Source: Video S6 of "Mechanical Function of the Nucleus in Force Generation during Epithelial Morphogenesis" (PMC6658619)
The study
The authors film apoptotic cells in the developing Drosophila leg, where tissue folds form during metamorphosis, and test which cell components matter for forces along the apico-basal axis. They use RNAi, live imaging and laser cuts.

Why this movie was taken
It is the talin RNAi condition, to be compared with a control movie (Video S2). Talin links integrin receptors at basal adhesions to actin. Leg discs were dissected at the white pupal stage and cultured for live imaging. Green is GC3Ai, a cytoplasmic GFP reporter of caspase activity that marks apoptotic cells; red is α-catenin-TagRFP, a component of adherens junctions. Expression used the apterous-Gal4 driver. Single panel; it appears to be a sagittal view with the apical side at the top (inferred from the red junction band). The printed clock runs from 0 to 47 min over 48 frames, about 1 min per frame. A scale bar is drawn but its length is not stated.

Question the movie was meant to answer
When Talin is reduced, what do the shape of the apical surface, the apoptotic cell and its junction signal do over time?

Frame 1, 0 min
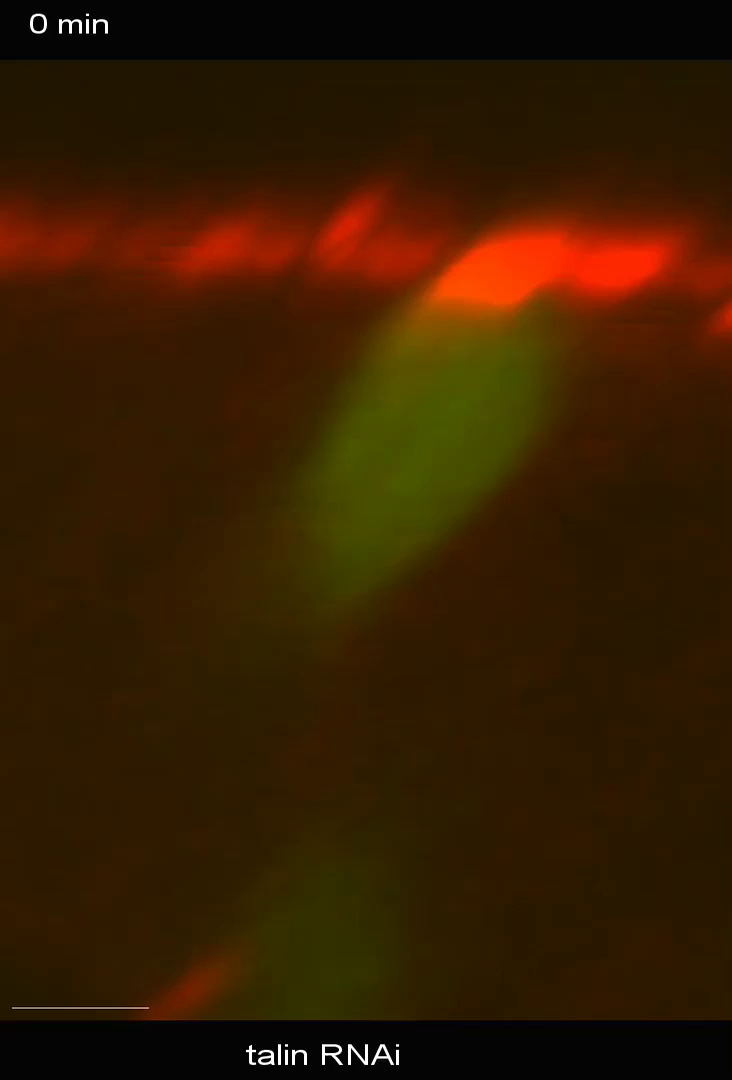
The leg disc is a single-layered epithelium of tall cells, joined near their apices by adherens junctions, where α-catenin links E-cadherin to actin, and held basally by integrins that Talin couples to actin. Earlier work in this tissue showed that a dying cell does more than leave: it keeps its junctions for a time, builds an apico-basal actomyosin structure, and pulls the apical surface inward before it is lost, which helps start a fold. A cell can pull its apex down only if the force is resisted somewhere deeper. Reducing Talin asks whether integrin adhesion at the base provides that resistance.

One cell has already activated caspases, since its cytoplasm carries the GC3Ai signal, though only moderately. It is still a columnar cell, slanted and tapering basally, and not yet rounded or visibly fragmented. It remains attached at the apex, where α-catenin is much stronger over it and an adjacent contact than along the rest of the band, perhaps because its junctions are concentrating. The apical surface is nearly level, with no clear indentation, so this is a useful starting reference. A fainter GC3Ai body lies far deeper, beside another α-catenin patch; it could be a second dying cell, debris or part of another epithelial layer.

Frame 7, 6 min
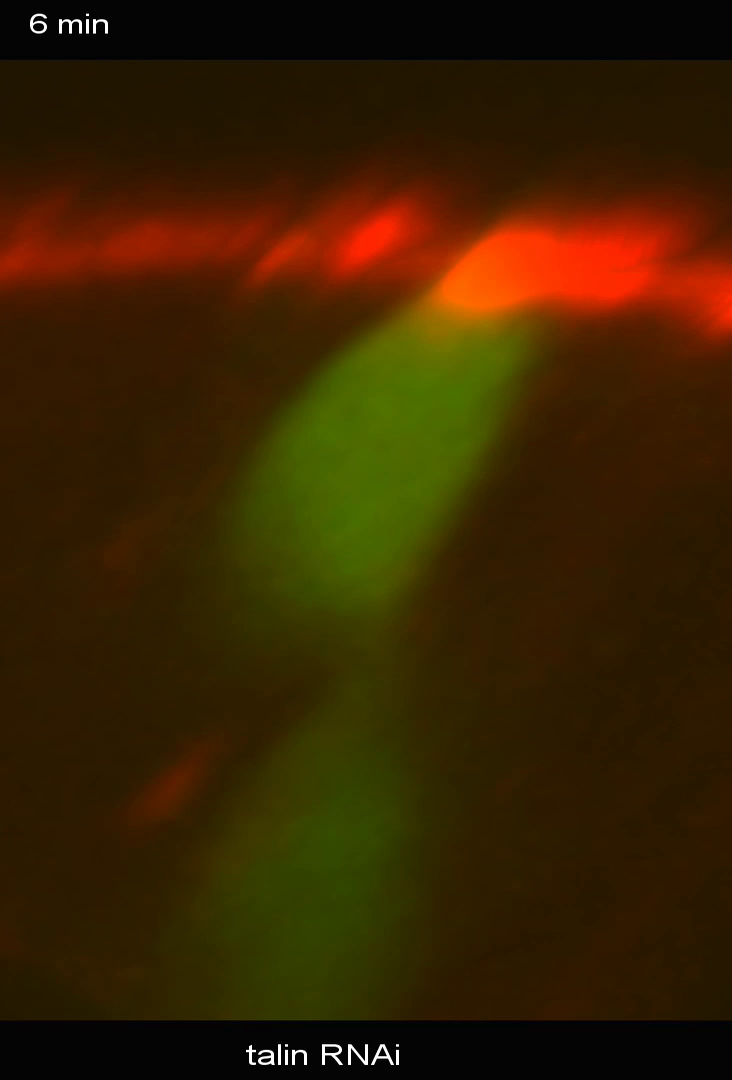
The dying cell is pushing further into apoptosis without yet moving the apical surface. GC3Ai brightens steadily in its cytoplasm over the six minutes, which fits continuing caspase activity, since cleaved reporter accumulates. The cell body becomes broader below a slightly narrower neck, so it is probably beginning to change shape, though it has not fragmented. α-catenin stays strong at its apex and the neighbouring contacts look more continuous with it, so the cell is still attached. The apex holds its level, giving no sign of effective downward pull so far; without the control at a matching stage, that cannot yet be credited to Talin loss.

The deeper GC3Ai material brightens and extends apically, until a faint bridge almost joins it to the cell. It may therefore be the cell's own basal part, a reading I now favour slightly over separate debris. The deep α-catenin patch also shifts apically, so weakened basal anchorage is possible, but so is tissue drift.

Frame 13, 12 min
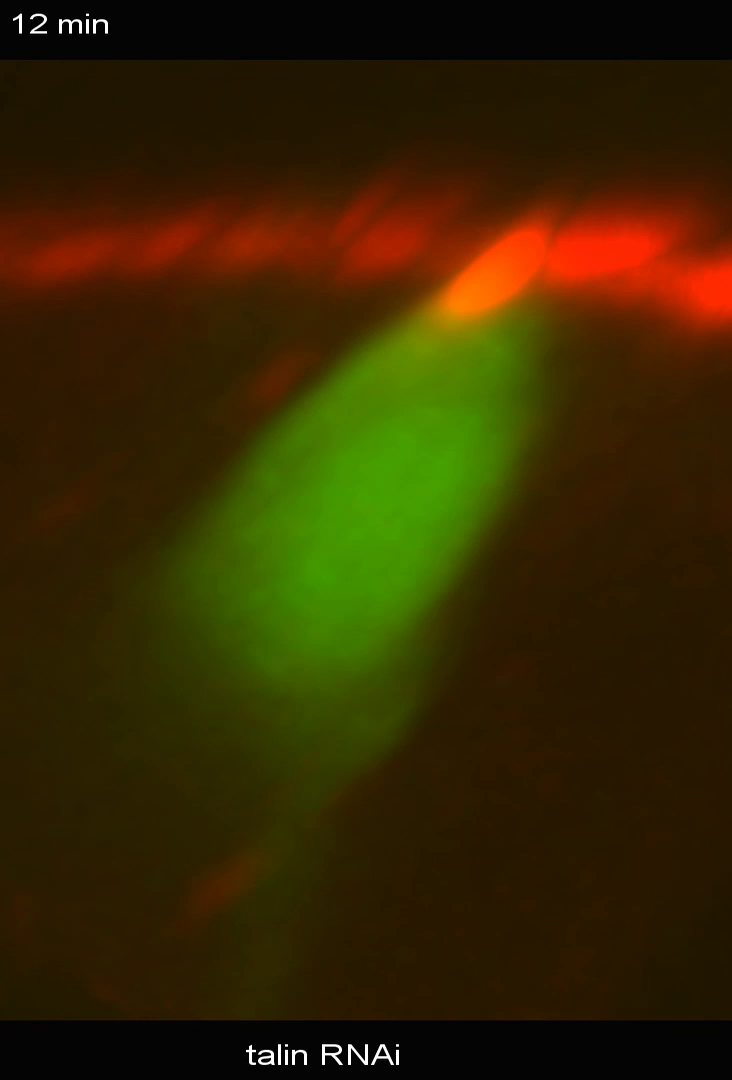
The dying cell is shortening toward its apex, drawing its deep cytoplasm up while moving its apical surface only slightly. Its upper and deep GC3Ai-filled parts join into one column by 8 min, strengthening the view that both belong to the same cell, although movement through the optical section could also link them. The cytoplasm then gathers apically into a broad body, leaving only a faint basal tail by 12 min. Total GC3Ai in the section rises by about half, probably through continued caspase activity as well as cytoplasm entering the section.

The apical junctions stay attached, and their α-catenin patch narrows and separates from the neighbouring signal, suggesting apical constriction. As the deep cytoplasm rises, the apex dips by about a quarter of the junction band's thickness at 8 min, stays slightly low until 11 min and has largely recovered by 12 min. The study's control cell dips about twice as far, in a clear V. Contraction itself is probably intact: in companion movies a talin RNAi cell still builds an apico-basal myosin structure, but its nucleus rises in about 3 min rather than 8. A deep end that slips up instead of resisting would explain the weak pull, though basal adhesion is not visible. Basal withdrawal alone is weaker evidence, since dying leg cells normally detach basally first (PMC10372408). The deep α-catenin patch moves basally, opposite to the cytoplasm, so it says little about anchorage.

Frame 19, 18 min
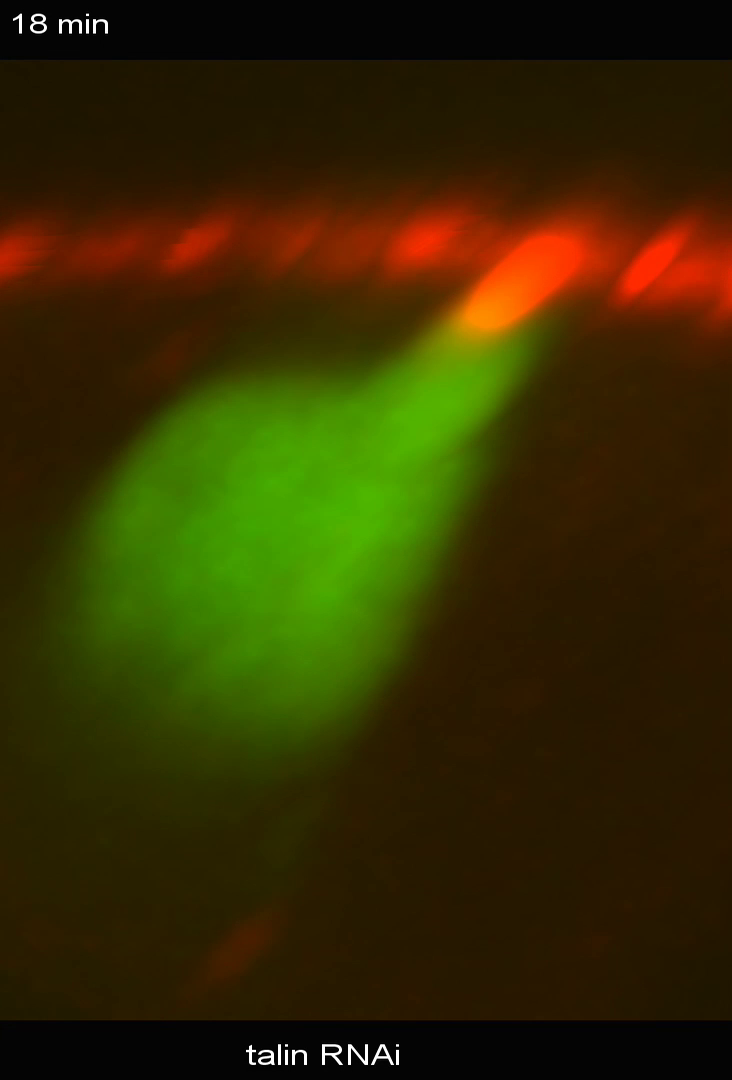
The dying cell is rounding up below a narrow apical stalk, while its junctions still hold it in the epithelium. Its cytoplasm swells sideways from about 15 min, and by 18 min a distinct neck separates this rounded body from the apex. Cortical contraction or squeezing by neighbours could displace cytoplasm from beneath the apex, but neither actomyosin nor neighbour outlines are labelled. The basal tail fades, consistent with retraction, though it could also be leaving the optical section. The main body no longer moves apically, so the shortening I described earlier now comes mostly from losing the tail.

The cell's α-catenin patch lengthens along the cell axis and its brightest area enlarges, while the large adjacent signal gives way to a smaller, separate contact; junctions are probably gathering or remodelling. The apex dips once more at 15 min, by no more than a fifth of the junction band's thickness, and is level again by 17 min, although the patch's deep end stays lower and so the patch lengthens. The apex is probably under some tension, but the cell again makes only a brief, shallow dip. The control cell held a deeper one for several minutes while it was still long, before rounding.

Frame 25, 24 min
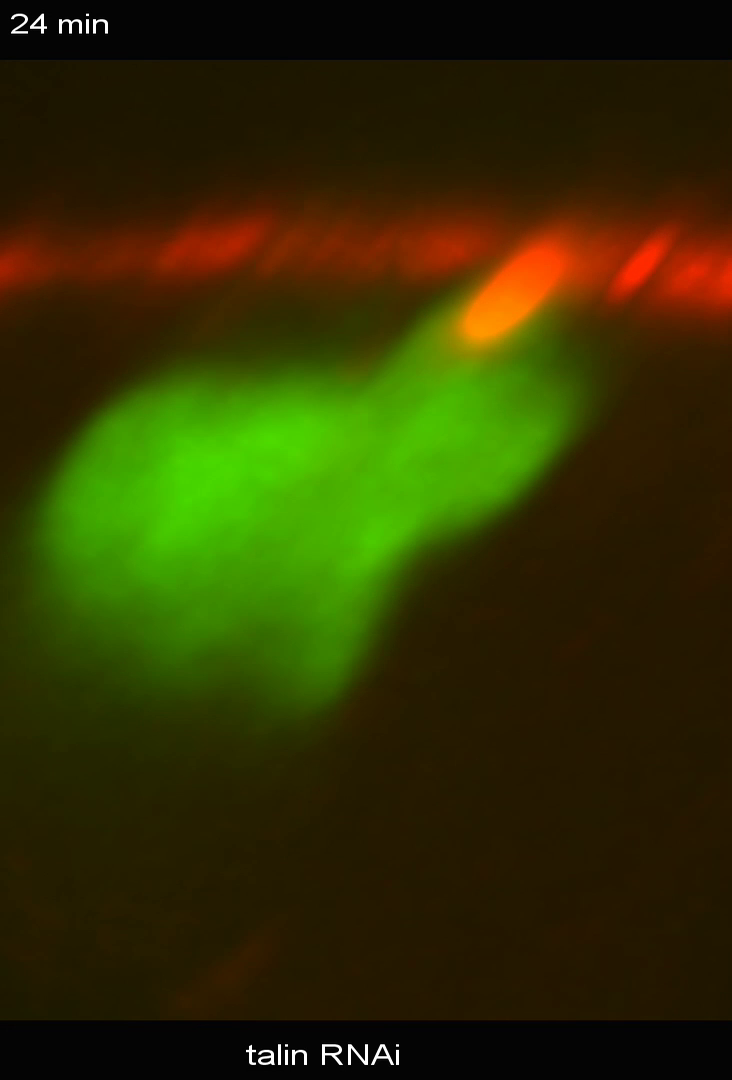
The dying cell stops rounding and becomes multilobed, which suggests its cortex is contracting unevenly, as in apoptotic blebbing, while its junctions still hold. By 21 min a cleft on its apical side separates a rounded side lobe from a slanted arm leading to the apex. From 22 min cytoplasm bulges just beneath the junctions, and the arm pinches in below the bulge. The lobes stay connected, so this is not yet visible fragmentation. The narrow stalk at 18 min was therefore a passing shape, not a lasting displacement of cytoplasm from beneath the apex.

GC3Ai brightens further, especially in the side lobe, and the basal end shortens again, consistent with ongoing caspase activity and compaction. The cell's α-catenin patch becomes slimmer and sits slightly deeper, but neighbouring junctions shift a little too and the surface stays nearly level. Blebbing itself says little about Talin: dying leg cells normally pull on the apical surface and then bleb (PMC10372408), and the study's control cell also becomes lobed within a few minutes of its deepest indentation. What stands out is the order of events, because this cell has reached the blebbing stage without a clear indentation before it.

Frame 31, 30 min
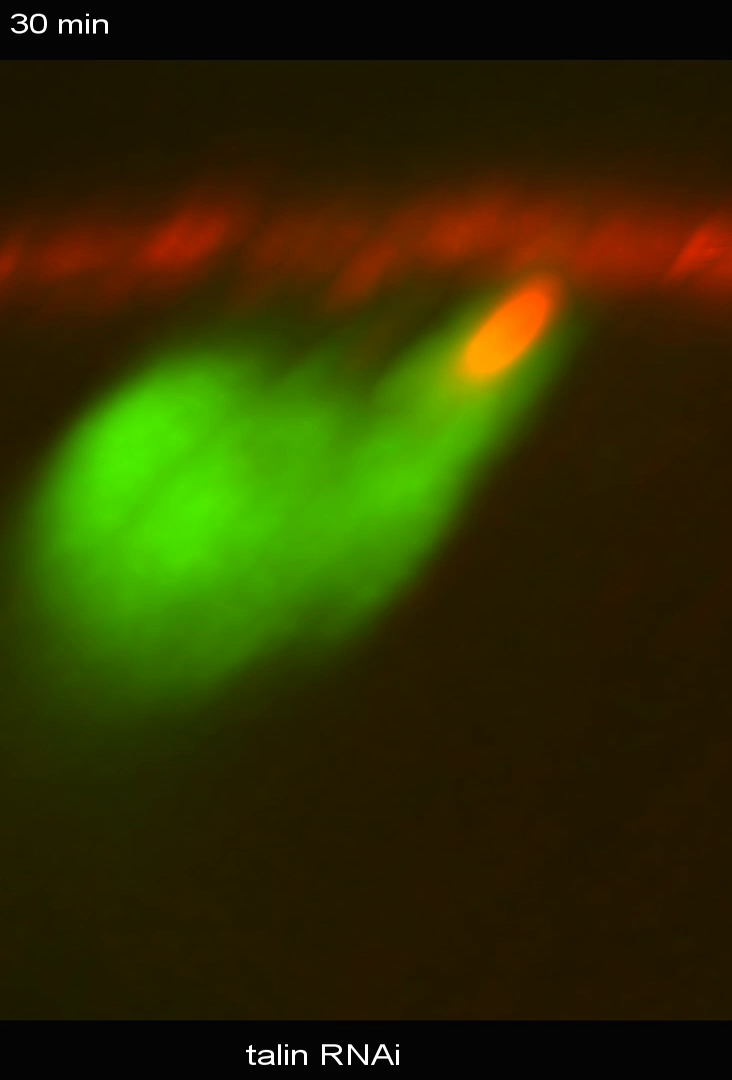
The dying cell is beginning to pull its junctional cap out of the surrounding junction plane, without drawing the epithelial surface down with it. Its compact α-catenin patch dips at 25 min, partly recovers, then from 28 min stays just beneath the neighbours' band, which remains nearly level and continuous above it. Its junctions are probably disengaging while neighbours seal over the apex, so the inward movement is local extrusion more than a shared indentation. Contacts outside this optical section could still connect them. This inward movement needn't mean firm basal anchorage: cell contraction or squeezing by neighbours could also cause it.

The bulge beneath the junctions swells until 26 min, then subsides, leaving a slim arm by 30 min, while the side lobe loses its notch and rounds up. Such reversible swelling over minutes supports apoptotic blebbing. The lobes remain joined and GC3Ai stays strong, so the cell has not visibly fragmented.

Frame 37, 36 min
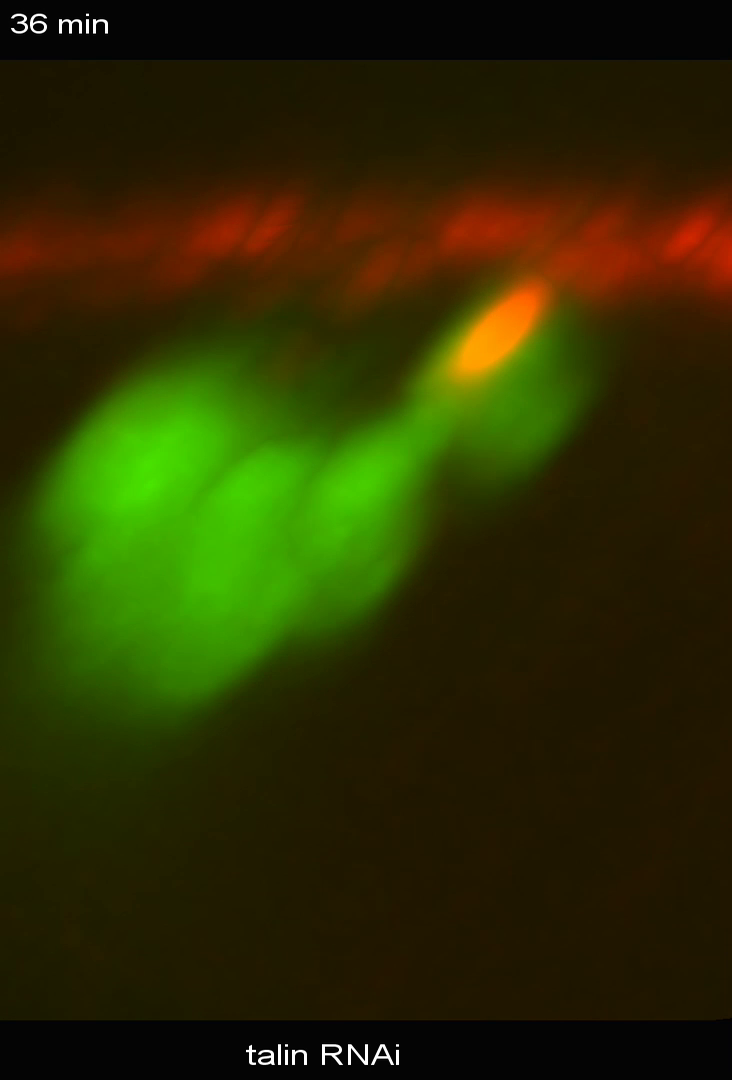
The dying cell constricts into a string of lobes, still connected, while its junctional cap stays where it was. A cleft deepens between the side lobe and the arm from 31 min. The side lobe pushes basally around 33 to 34 min, draws back, and is itself subdivided by 36 min. A new bulge grows beneath the junctions from 32 min, on the side away from the main body, and by 36 min only a thin neck links the cap to the deeper lobes. Uneven actomyosin contraction and blebbing would produce this; such constrictions can precede apoptotic bodies, but earlier ones refilled and no piece has separated. GC3Ai dims by roughly a tenth, perhaps through bleaching, leakage or movement out of focus, so it need not mean less caspase activity.

The α-catenin patch remains compact and bright, its tip still touching the underside of the neighbours' level band. Extrusion of the cap has therefore stalled since 30 min. With so thin a neck, the cell body is now poorly placed to pull on its apex. That does not point to Talin in particular, because the control cell at its lobed stage also lies beneath a level surface, with its α-catenin patch below the band.

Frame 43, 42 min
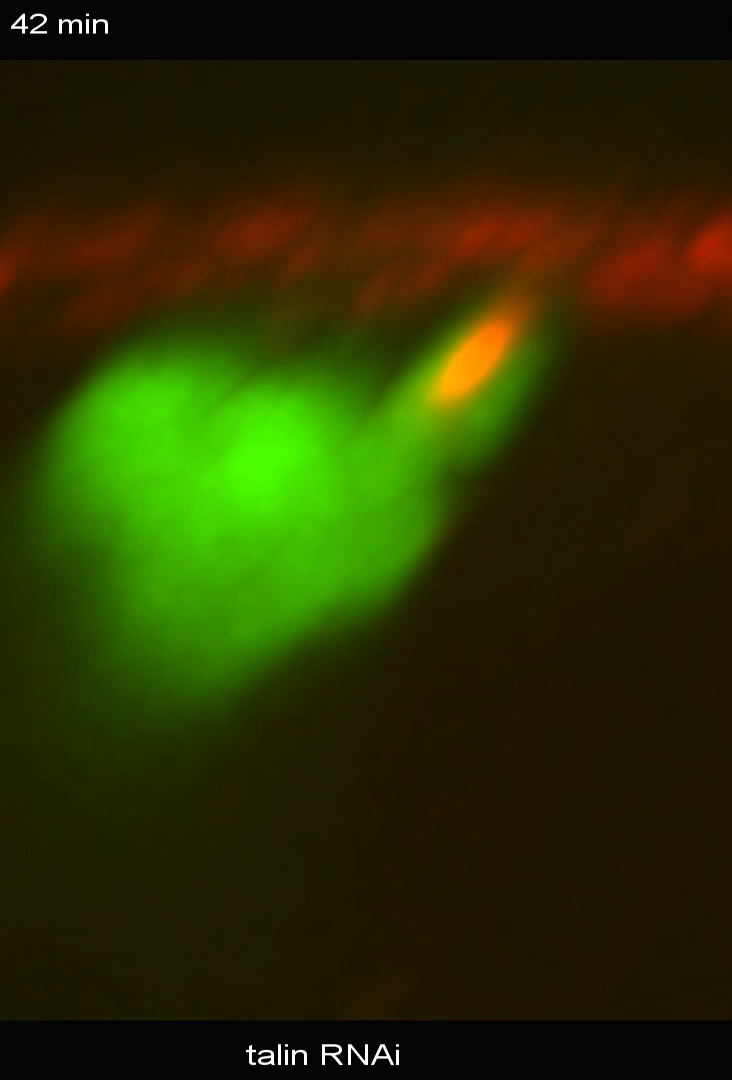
The dying cell keeps blebbing as one connected body, and its constrictions again prove reversible. The lobes seen at 36 min largely merge by 38 min. A new rounded lobe then bulges out on the apical side at 39 min, and its cleft becomes shallower by 42 min. The neck to the cap widens as the bulge beneath the junctions shrinks, suggesting cytoplasm flows back into the body. GC3Ai brightens again, making bleaching or leakage unlikely causes of its earlier dimming; shifting thickness or focus fits better.

The α-catenin patch sinks further from 38 min, by about a third of the junction band's thickness relative to its neighbours, and leans toward the cell body, leaving a faint strand to the band. Its junctions are probably stretching or detaching as slow extrusion resumes. The band shifts slightly but forms no clear indentation, so the thicker connection still produces no visible shared pull. Junction detachment could by itself prevent transmission, and the control's cap also lies free below a recovered surface at its lobed stage, so the level surface this late is a poor test of basal resistance.

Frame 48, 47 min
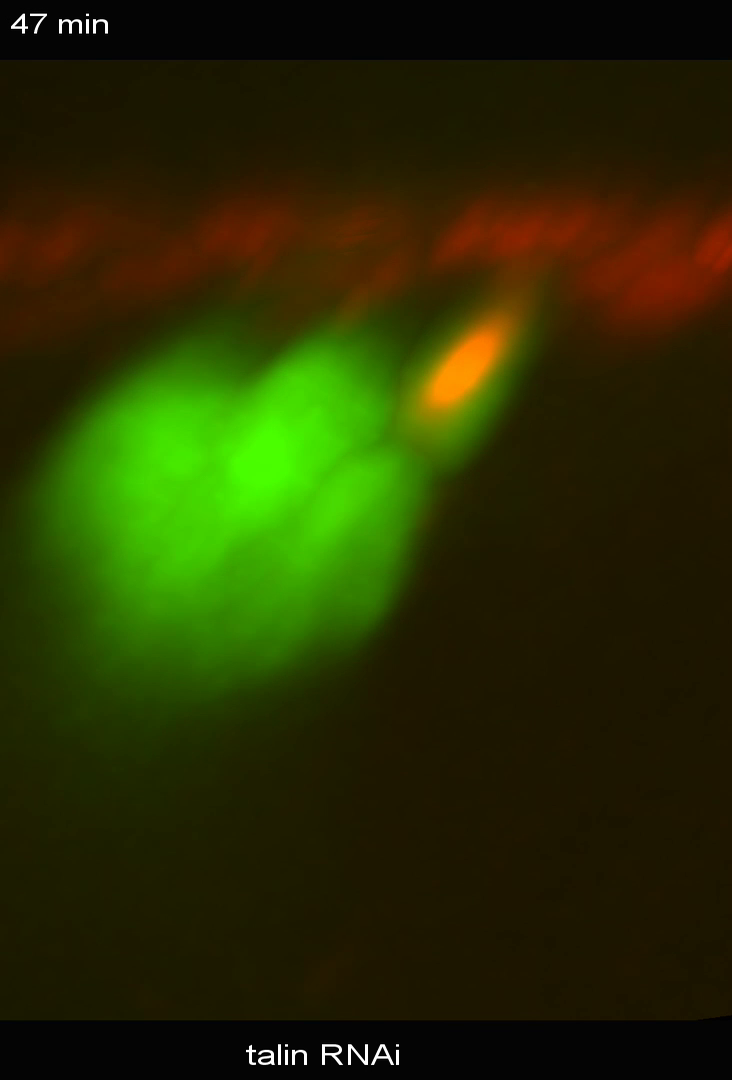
The dying cell is deeply lobed and nearly parting from its junctional cap, still without drawing the surface inward. Its middle lobe pushes apically from about 45 min and stands behind a deep cleft at 46 min, which partly fills by 47 min, as expected of a cortex that keeps contracting and yielding. The neck to the cap thins at 44 min, refills, then narrows almost to nothing as a second cleft sets off the lobe below it. Cap and body may be separating, but earlier clefts reversed and a link could lie outside this section.

The α-catenin patch sinks slightly more until 44 min and then holds, roughly half a band thickness deeper than at 36 min, so extrusion did resume and has paused again. Over 47 min the cell shortened, rounded, blebbed and slipped its gathered junctions below a nearly level band. The study's control cell does all of this too, but first pulls the surface into a clear V for several minutes. Here the only counterpart is a shallow dip at 8 to 11 min and a briefer one at 15 min. That supports Talin-dependent anchorage being needed for an effective pull, though one cell of each kind cannot prove it.

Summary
A dying leg cell can bend its epithelium only if its contraction is transmitted between apical junctions and something deeper that resists. Here, with Talin reduced, the cell shortens but barely moves the surface. At 0 min it is a slanted column with moderate GC3Ai and broad apical α-catenin. By 12 min total GC3Ai in the section has risen about threefold, consistent with continuing caspase activity. The cytoplasm has gathered apically, leaving a faint basal tail that later disappears, through retraction or by leaving the section. While it rises, the apex dips by only about a quarter of the junction band's thickness (8 to 11 min), with a briefer dip at 15 min. The cell then rounds, and by 21 to 24 min becomes lobed; clefts and bulges form and partly reverse, as in actomyosin-driven blebbing. Its α-catenin narrows into a compact patch, which slips beneath the neighbours' band from 28 min while that band stays nearly level. By 47 min the cap is deeper and almost separated from a lobed but not clearly fragmented body. Dying leg cells normally detach basally first, pull, then bleb (PMC10372408), so the unusual step here is the weak pull. Weak basal anchorage would explain it, although adhesion and force were not visible.

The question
Largely answered for this cell. The apical surface stays nearly level apart from the two shallow dips (compare 5, 8 and 17 min). In the study's control cell, the surface forms a clear V, about twice as deep, strongest at 15 to 17 min, and recovers as the cell becomes lobed. The apoptotic cell shortens by 12 min, rounds by 18 min, then blebs into changing lobes (24, 36 and 47 min). Its α-catenin patch becomes compact and elongated (12 and 24 min) and sinks below the band in two steps (24 to 30 and 36 to 44 min). It stays far brighter than the band, which fades along with the background, probably through bleaching. Shortening, blebbing and the sinking patch all occur in the control too, so only the weak, brief indentation separates them. Attributing that to Talin loss still needs more cells and proof of knockdown.

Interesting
First, the shallow dip coincides with the rise of deep cytoplasm, so the cell probably does pull while its deep part slips upward. In companion movies a talin RNAi cell still forms an apico-basal myosin structure, but its nucleus rises in about 3 min rather than 8, which suggests lost restraint more than lost contraction. The nucleus is not labelled here, so I am only moderately sure. Filming nucleus, myosin and junctions in the same cell would test this.

Second, the α-catenin patch stays compact after leaving the neighbours' plane. Control and klarsicht RNAi cells do the same, so this is probably a normal late step: the cell may carry away a collapsed junction ring while neighbours seal above it. I am less sure of the sealing, because links could lie outside the section. E-cadherin labelled separately in the cell and its neighbours, in three dimensions, would test it.

Third, clefts open and partly refill while the cell is still attached, and large lobes bulge mainly to one side. Uneven cortical contraction or lower resistance from neighbours could cause this. I am confident of the reversals, unsure of the cause. Myosin and membrane markers, with Rok inhibition, would help.

